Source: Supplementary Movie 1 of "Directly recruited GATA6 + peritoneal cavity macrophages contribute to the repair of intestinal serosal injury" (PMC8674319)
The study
The authors make a small sterile burn on the outer (serosal) surface of the mouse colon with a heated needle tip and use spinning-disk confocal intravital microscopy in anaesthetised mice to study how monocytes and macrophages respond to intestinal injury.

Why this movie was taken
It is part of the basic description of the burn model, which is meant to clear resident cells from a focal area about 500 µm wide reaching into the lamina propria. The mouse appears to be the Cx3cr1-GFP/+ Ccr2-RFP/+ double reporter: green reports CX3CR1+ monocytes/macrophages, red reports CCR2+ monocytes. Blue is not explained for this movie; it may be a blood vessel label, but this is unsure. The injury site is at the upper right. Single panel, 10× objective, recorded 6 h after the burn for about 20 min; 76 frames, about 17 s apart if evenly spaced. Elapsed time is printed at the upper right (0 to about 21 min). No scale bar.

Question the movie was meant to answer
Where are the red and green cells relative to the injury site, and how, if at all, does each population move during the recording?

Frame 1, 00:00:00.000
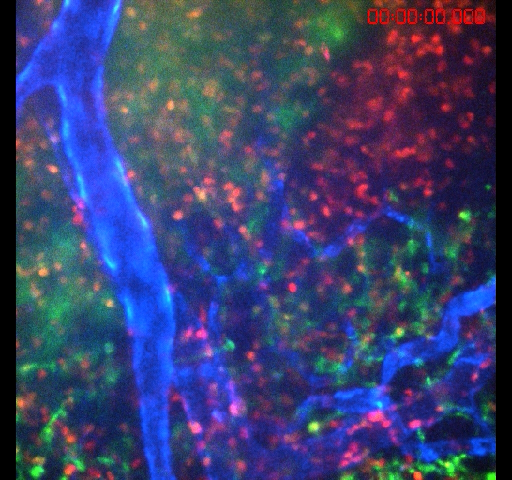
The colon wall six hours after a focal burn is being invaded by monocytes from the blood, while its resident macrophages remain outside the damaged core. In healthy gut, CX3CR1+ macrophages in the muscle layers and lamina propria clear debris and support tissue upkeep. Ly6Chi CCR2+ monocytes leave the marrow in response to CCR2 ligands, enter tissue through venules and, in other settings, lose CCR2 and gain CX3CR1 as they mature. The burn kills residents locally, so the movie can ask which population fills the gap and whether its cells are travelling or already settled.

Here, numerous rounded or slightly elongated CCR2-RFP cells already occupy the injury, where CX3CR1-GFP is almost absent, as expected if residents were destroyed and newcomers have not matured. CX3CR1-GFP cells, some elongated or branched, lie beyond the margin and are densest in the tissue below the burn and farther from it, with CCR2-RFP cells among them. Some cells appear to carry both reporters, possibly intermediates, though overlap in depth could mimic this. CCR2-RFP cells also cluster along structures that are probably labelled vessels, plausibly entry routes; the core shows little vessel signal, perhaps because burned vessels lost perfusion. One frame cannot reveal movement.

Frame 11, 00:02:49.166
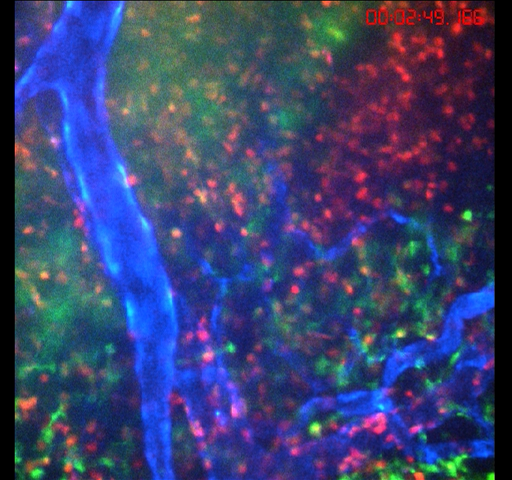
CCR2+ monocytes around the burn are already drifting toward it, slowly and one by one, while CX3CR1+ cells largely hold their positions. In the tissue flanking the core on both visible sides, about four in five trackable CCR2-RFP cells move inward. Their average gain is small, roughly a quarter of a cell diameter in under three minutes, but the vessels beside them stay put, so tissue drift does not explain it. This is what weak chemotaxis would produce. Inside the core, monocytes change spacing and outline with little net travel, as if already at their destination.

Not every cell obeys. A rounded CCR2-RFP cell beside the large vessel jumps about one and a half diameters within the first 17 seconds, then curves back toward that vessel, ending no nearer the burn. The group beside the branching vessel below the burn changes from an elongated patch to a compact cluster, which fits crawling on or just outside the wall, without a definite exit from the blood.

The branched CX3CR1-GFP cells far from the burn and most of the rounded ones near its margin keep nearly the same neighbours and vessel landmarks, as anchored residents should. They have not filled the core.

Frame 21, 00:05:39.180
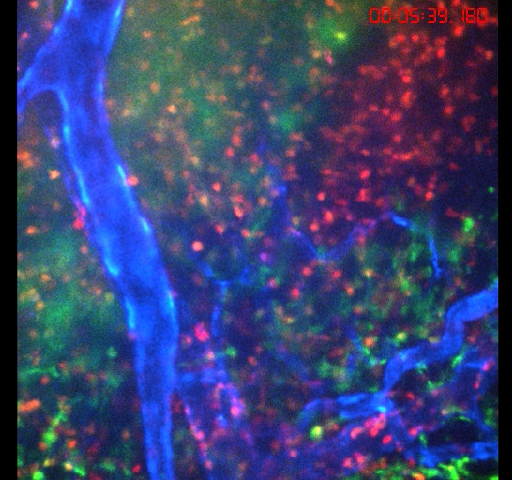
CCR2+ monocytes are now clearly migrating as individual cells. A rounded CCR2-RFP cell in the tissue beside the large vessel moves about two cell diameters in under three minutes. Its path stays fairly steady after allowing for slight tissue drift, which suits amoeboid crawling rather than transport in blood. It heads across the tissue, at an angle to the burn, and gains about one diameter on it. Less conspicuously, monocytes in the tissue flanking the core keep creeping inward. Three quarters or more of those that can be followed move that way, at about 0.08 cell diameters per minute, while cells beyond the large vessel show no such bias. A local attractant is therefore likely, though the movie does not show which. In the core, CCR2-RFP cells keep changing spacing and outline with little net travel, perhaps searching among debris. The group beside the branching vessel, compact earlier, has loosened into more separate cells, consistent with monocytes crawling along or around the wall, though entry from the blood is still not shown.

Most CX3CR1-GFP cells, including the branched ones far from the burn, stay in place. One rounded cell near the margin lengthens, its centre shifting less than half a cell diameter away from the core. It is changing shape more than travelling, and it is not closing on the injury.

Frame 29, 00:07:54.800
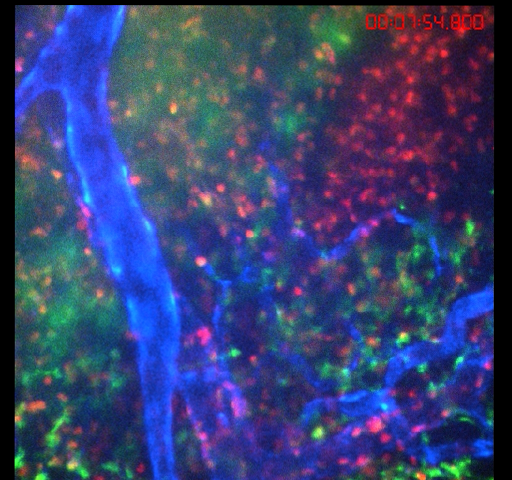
CCR2+ monocytes around the burn continue their slow advance toward it, each along its own route. About three quarters of the followed cells in the flanking tissue move inward, at roughly 0.08 cell diameters per minute, while neighbouring vessels stay in register. Some move several times faster than those next to them, so this is crawling, not the tissue sliding as a sheet.

The rounded CCR2-RFP cell beside the large vessel is an exception. It pauses for nearly a minute, then advances about one and a half diameters relative to the nearby vessels and ends beside a thin, branched one. Its course now runs roughly parallel to the large vessel and slightly away from the burn, so it has turned. Its stop-and-go path suits local searching, or guidance by vessels, better than a response to a gradient from the injury.

The monocytes below the larger branching vessel, loosened earlier, draw partly back into a rounded cluster, probably milling in the perivascular space. Monocyte signal also strengthens along the thin vessel at the burn margin, but a slight focal shift could contribute, so it does not establish recruitment.

CX3CR1-GFP cells around the margin and in the distant branched network largely keep their places, and the core remains almost free of them.

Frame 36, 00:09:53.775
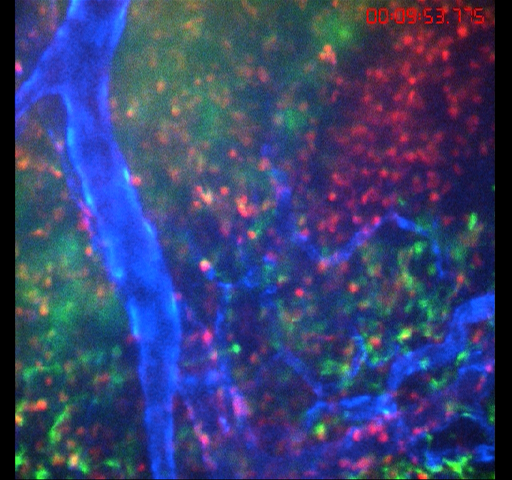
CCR2+ monocytes around the burn keep inching inward, even though the most conspicuous cell is at rest. About three quarters of the followed cells in the flanking tissue still gain ground on the core at roughly 0.07 cell diameters per minute, too slowly to notice over two minutes unless many cells are compared. The CCR2-RFP cell followed beside the large vessel has paused next to the thin, branched one; its small final displacement is mostly shared with the surrounding tissue. Contact with matrix or vessel-associated cells may be holding it there, though a pause is also normal in stop-and-go crawling. Below the larger branching vessel, the rounded monocyte cluster opens again into a short row of distinguishable cells. Its repeated tightening and loosening fits perivascular milling better than steady outflow.

The monocyte signal along the burn-margin vessel eases but stays above its starting level. The tissue jolts briefly at the end of this interval, so the change says little about recruitment.

CX3CR1-GFP cells change outline slightly but keep their neighbours. One probable double-reporter cell beside the branching vessel lengthens without leaving its place, and the CX3CR1+ population still does not enter the core.

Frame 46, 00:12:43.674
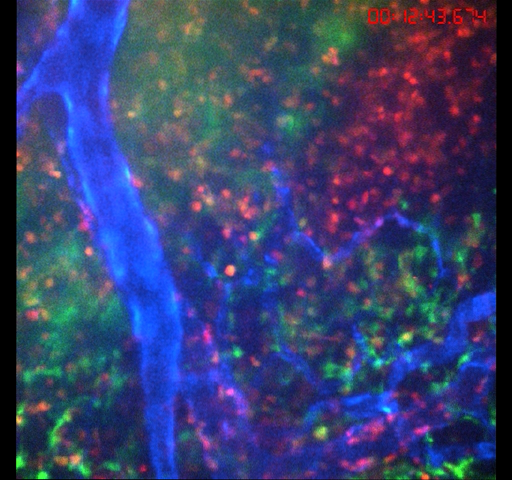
The CCR2+ monocyte beside the thin, branched vessel has resumed crawling, so its earlier halt was temporary. It covers about two and a half cell diameters relative to the vessels, mostly in the first 90 seconds, then rounds up and nearly stops. It moves away from the large vessel, across the thin branches rather than along them, and at roughly 45 degrees to the burn, so this run does bring it closer. Short runs between pauses suggest amoeboid crawling, perhaps with the cell releasing one contact and engaging the next. It carries CX3CR1-GFP as well as RFP, whereas a comparably bright RFP cell not far away shows almost none. In reporter mice, Ly6Chi monocytes are already GFP-low rather than negative (PMC11119841), so this alone would not mean maturation.

In the tissue flanking the core, most other followed monocytes also keep creeping inward, at about 0.05 to 0.09 cell diameters per minute. Below the larger branching vessel, the monocytes form a more drawn-out band along it, consistent with perivascular crawling, although a slight focal change complicates their outlines. Core monocytes shift locally with almost no net travel. CX3CR1+ cells near the margin and in the distant network keep their places, and the core stays almost free of them.

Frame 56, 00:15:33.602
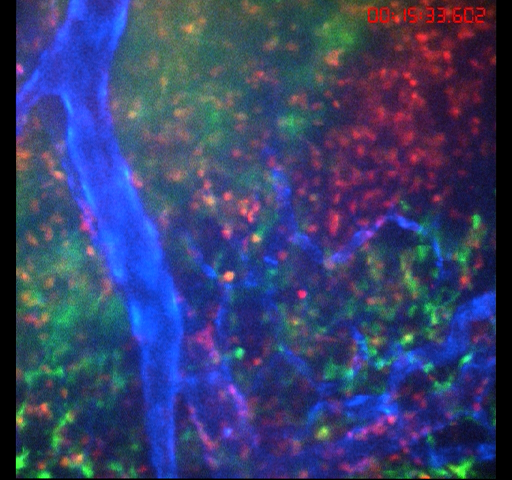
The CCR2+ monocytes around the burn still move inward, but more slowly, while the best-followed cell rests. In the flanking tissue nearly four in five followed cells gain ground on the core, now at about 0.05 cell diameters per minute. Inside the core there is no net travel. The cell beside the thin, branched vessel stays paused after its run, creeping about half a cell diameter relative to the vessels and changing from round to slightly flattened. It may be remodelling its contacts before another run, but no new heading is clear. Farther across the tissue, another CCR2-RFP cell that had dimmed regains its earlier brightness as a compact sphere, almost without moving sideways. It probably rises into the focal plane or rounds up; so fast a gain in reporter expression is unlikely. A cell at the bend of the burn-margin vessel fades in place, perhaps by moving in depth. Monocytes may therefore be migrating between tissue layers, which a flat view would miss.

The perivascular band dims unevenly, which focus could explain. CX3CR1+ cells in the margin and distant network reshape slightly but keep their neighbours, and still do not enter the core.

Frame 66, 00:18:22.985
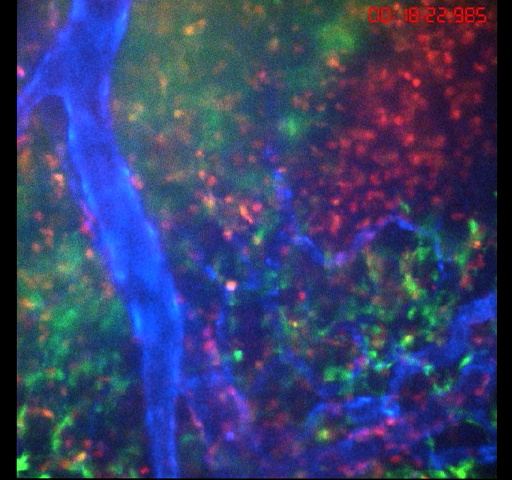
The CCR2+ monocytes in the tissue flanking the burn continue to edge toward it, about three quarters of the followed cells gaining ground at roughly 0.06 cell diameters per minute. The cell followed beside the thin, branched vessel again goes its own way. It stays almost still for the first minute or so, then creeps a little over half a cell diameter relative to the vessels. It moves along a thin branch and away from the core, becoming rounder again, which suits slow amoeboid crawling, perhaps guided by the vessel wall. So vessel contact may override whatever draws its neighbours.

The CCR2-RFP cell that had brightened into a compact sphere now dims and shrinks without moving sideways. That reversal strengthens the case for movement through the focal plane over a change in reporter expression, though it does not separate crawling in depth from focal drift. Between the thin vessels and the burn, one monocyte in a small group now appears drawn out, as if polarising. A probable double-reporter cell in the distant network also lengthens in place.

Core monocytes still jostle locally. CX3CR1+ cells keep their neighbours at the margin and remain outside the core.

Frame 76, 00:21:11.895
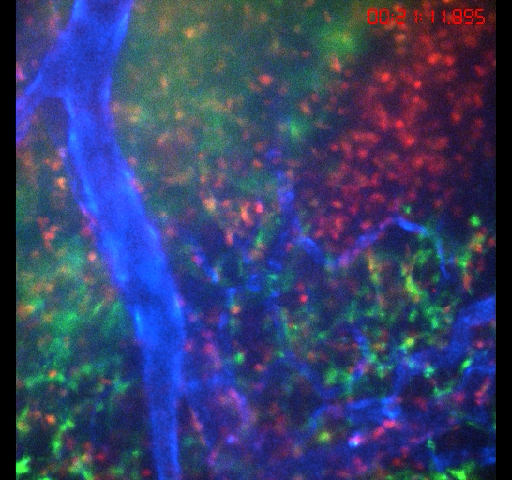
The followed CCR2+ monocyte makes another run and seems to sink from view. It creeps for the first 50 seconds, then travels about two cell diameters in roughly a minute along the thin branch, away from the burn, and stops. Its RFP dims and its outline shrinks, leaving a small spot showing both reporters. The steps are continuous, so this is probably the same cell moving deeper, although it passes over a separate CX3CR1-GFP spot on the way. The compact CCR2-RFP sphere farther across the tissue brightens again in place, further favouring changes in depth or focus over reporter expression.

In the perivascular band, a compact spot bright for vessel label and in the GFP channel appears within about 30 seconds, beside an RFP cell already there, and stays put. It could be a cell arrested in a vessel, or captured label bright enough to bleed between channels, but no exit is shown.

Most followed monocytes flanking the burn still edge inward. Over 21 minutes they average about one and a half cell diameters and the fastest four or more, without a visible rise in monocyte numbers in the core. CX3CR1-GFP cells mostly reshape in place outside it, one at the margin shortening and rounding.

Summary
Six hours after a colon burn, CCR2+ monocytes occupy the injury and more are creeping toward it, while CX3CR1+ macrophages lie mainly around it. The burn was designed to kill residents; in other work, CCR2+ monocytes become CX3CR1+ intestinal macrophages (PMC7067862). At 00:00, CCR2-RFP cells already crowd the core, so most probably arrived before recording. Until 21:11 they shift locally there with little net travel.

In the flanking tissue, about four in five followed monocytes move inward, at roughly 0.07 cell diameters per minute, faster in the first half than later. One conspicuous monocyte does not conform. It runs by 02:49 and 05:39, turns by 07:54, pauses by 09:53, runs nearer the burn by 12:43, pauses by 15:33, then runs away from it along a thin vessel and fades by 21:11, probably moving deeper. Monocytes below the branching vessel cluster and spread repeatedly, which fits perivascular milling, although focus changes contribute.

CX3CR1-GFP cells mostly reshape in place. The core stays nearly free of them, so no maturation there is visible within 21 minutes.

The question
The movie answers most of the question. Position is clear: at 00:00, 09:53 and 21:11, CCR2+ monocytes fill the injury and are also scattered through surrounding tissue and along vessels, whereas CX3CR1+ cells lie outside, densest below the burn and in the distant network. Some cells carry, or appear to carry, both reporters.

Movement differs between the populations. Within about a dozen cell diameters of the core edge, CCR2+ monocytes advance inward throughout, averaging about one and a half diameters in 21 minutes and four or more for the fastest. Farther out the bias fades to nothing. Nearby vessels move less than a tenth of a diameter, so this is not tissue drift. CX3CR1+ cells in the same zone move inward at about a third of that rate or less, keep their neighbours and do not enter. The number of detectable monocytes in the core does not rise, so accumulation itself is not captured. Entry from blood, depth changes and crowded core paths remain unresolved.

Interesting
First, the inward bias is confined to a zone around the burn and comes from both visible sides, as a short-range attractant would produce. I am fairly sure of the bias, but the cue is a guess, and slight contraction toward the wound could add to it. Drift-corrected 3D tracking with and without CCR2 blockade would test this.

Second, the most mobile monocyte alternates runs and pauses near thin vessels and ends no nearer the burn. Vessel contact may override the inward cue. It is one cell; comparing many vessel-associated cells with vessel-free ones would show whether this is general.

Third, monocytes gather and spread beside the branching vessel, where a spot bright in the vessel-label and GFP channels appears next to an RFP cell by 21:11. It could be a perivascular niche or entry point. Confidence is moderate for the clustering and low for entry. Fast z-stacks with a confirmed endothelial label could show which side of the wall cells occupy.

Fourth, the core is rich in monocytes but shows little vessel signal. Monocytes may have entered from surviving marginal vessels and crossed the tissue, or burned vessels may lie out of focus. Earlier imaging with a perfused dextran and photoconverted monocytes would test this.

